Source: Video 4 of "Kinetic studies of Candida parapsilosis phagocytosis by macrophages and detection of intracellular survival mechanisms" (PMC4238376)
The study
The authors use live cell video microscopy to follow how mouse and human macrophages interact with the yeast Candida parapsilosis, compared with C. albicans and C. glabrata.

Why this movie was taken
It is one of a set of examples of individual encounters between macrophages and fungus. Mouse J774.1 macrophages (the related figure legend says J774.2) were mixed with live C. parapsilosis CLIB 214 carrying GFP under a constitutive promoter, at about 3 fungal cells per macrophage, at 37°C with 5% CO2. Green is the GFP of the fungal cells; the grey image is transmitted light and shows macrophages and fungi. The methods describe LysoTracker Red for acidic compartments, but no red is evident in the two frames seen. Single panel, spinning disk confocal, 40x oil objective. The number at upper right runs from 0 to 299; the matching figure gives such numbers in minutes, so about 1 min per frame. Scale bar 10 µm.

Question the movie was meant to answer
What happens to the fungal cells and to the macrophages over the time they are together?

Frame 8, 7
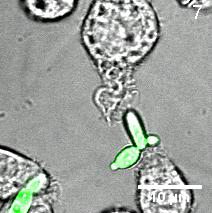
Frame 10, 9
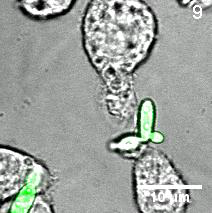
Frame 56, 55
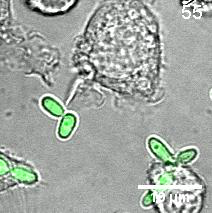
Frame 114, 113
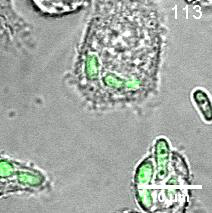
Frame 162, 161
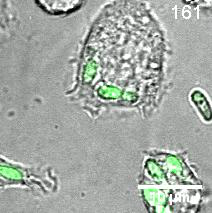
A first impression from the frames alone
Host appears to fold or break the branched cluster at its joint before enclosing it. At clock 76 the two-cell arm juts almost perpendicular to the elongated yeast. By 93-102 the oval yeast lies alongside and roughly parallel to it within the host outline. At 107-112 the elongated cell swings outward while the oval cells stay in place. During clock 4-9 the pair had rotated as a rigid unit, so the joint seems to have become flexible or parted while held. Macrophage folding of C. albicans hyphae has been reported; folding a budding cluster at its neck would be a compact version that turns an unmanageable shape into one that fits.

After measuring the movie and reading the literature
Yeast cluster comes apart as macrophage encloses it
A branched yeast cluster that kept its shape through more than an hour of macrophage contact came apart at one joint as it was packed inside; in all, 3 of 7 yeast joints followed into macrophages opened within about ten minutes of being enclosed, and whether the macrophage's force opened them is untested.

What cannot be tested comes first: nothing in these movies reads force, septum state or the effect of blocking actomyosin, so whether the macrophage breaks the joint is untested.

The cluster in the lower macrophage starts as an elongated yeast with a small bud at its base and an oval yeast, itself budding, joined to the same base. The macrophage works at it for over an hour, spreading over it and rounding up several times. The angle between elongated and oval cells is 98-112 degrees in every landmarked frame from clock 0 to 85. By clock 95 the oval pair has swung against the elongated cell, and the angle is 155-173 degrees through clock 102. The first reader's observation is real.

The interpretation offered fold or break. The pixels choose break. On a hinge, the oval's joint end would have stayed at the base of the elongated cell. It moved to the far tip, 6.0+-0.5 um from the base at clock 101. Tilt can only shorten an apparent distance, and neither end of the oval chain is within 4.0 um of the base at clock 100-102. Apparent gaps at clock 61-85, where the scale bar hides the joint, mean that earlier loosening is not excluded.

Of 7 joints followed into macrophages, 3 opened within about ten minutes of enclosure: this one, the upper pair at clock 70, and an arm on a pseudohypha in Video 3. Four did not, mostly younger buds, and two joints grown inside hosts also held; one, in Video 7, bent to a V and reopened without parting. None of 5 free joints opened. That contrast is weak (one-sided p about 0.16, joints not independent, watching times unmatched, cases noticed because they opened). Video 7 also begins with a small yeast moving clear of a pseudohypha in the open. Ordinary cell separation therefore remains a serious rival at about 0.35. Abrupt opening at enclosure after 45-130 minutes joined favours a push on a ripe neck, at about 0.5.

The source paper uses this movie for intracellular budding; Fig. 9C prints the upper pair joined at 63 and apart at 70 minutes without remark. Folding of C. albicans filaments at septa, with occasional breakage, was published later (PMC8053999). What remains is a short budding cluster parting at a neck during uptake, not found in eight searches: a new case of a known kind.

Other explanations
1. Ordinary mother-daughter separation that fell then by chance. For: budding yeasts separate by themselves (established); 4 of 7 joints did not open on enclosure; in Video 7 frames 1-8 a small yeast beside a pseudohypha changes angle and lies clear while free, though the two may never have been joined and a ruffle is close. Against: abruptness at enclosure in three joints, 0 of 5 free joints opening. About 0.35.
2. Fold at an intact joint. For: Video 7 shows one, by eye without measured angles (oblique at frame 120, V-shaped at 226-234, reopened later). Against here: the joint end ends at its partner's far tip. About 0.03.
3. Unchanged cluster seen in projection. Against: projection cannot lengthen 0 to 6 um. About 0.02.
4. Cells only stuck together, not mother and daughter. For: their division was not filmed. Against: narrow neck and rigid co-rotation at clock 4-9. About 0.1.

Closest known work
Nearest, opened: PMC8053999, PNAS 2021. Macrophages including J774.1 fold C. albicans hyphae, often at septal junctions, also tup1 pseudohyphal filaments and a mold; breakage of fixed hyphae during folding is reported; folding depends on actin-myosin and is promoted by Dectin-1 and beta2-integrin; authors say analogous forces may act on other cargo. Same: fungus bent or broken at joints by a host. Left as new: short C. parapsilosis budding clusters parting at a neck within minutes of enclosure, in 3 of 7 joints, with cause untested.
PMC5964189 (opened by keyword): C. glabrata division in macrophages; no neck breakage in passages read.
Search results only, not opened: PMC10581180 (Cx43 and hyphal folding), PMC8585483 (actin teeth and myosin-II constrict targets, a possible force source), PMC11410268 (filamentous E. coli and macrophage uptake).

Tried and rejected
A fixed-hinge fold was rejected by position along the axis and the either-end test. An earlier break at clock 52-77 looked likely from apparent gaps; the angle stayed at its starting value through clock 85 and the joint is hidden, so it is neither shown nor excluded. Automatic two-blob fitting of the free pair scattered from 80 to 176 deg when the pair touched the image edge and failed at clock 57 (178 deg, one cell); only frames with the whole pair in view were used, 105-122 deg over clock 31-56. A general claim that enclosure opens joints was dropped: 4 of 7 did not open.

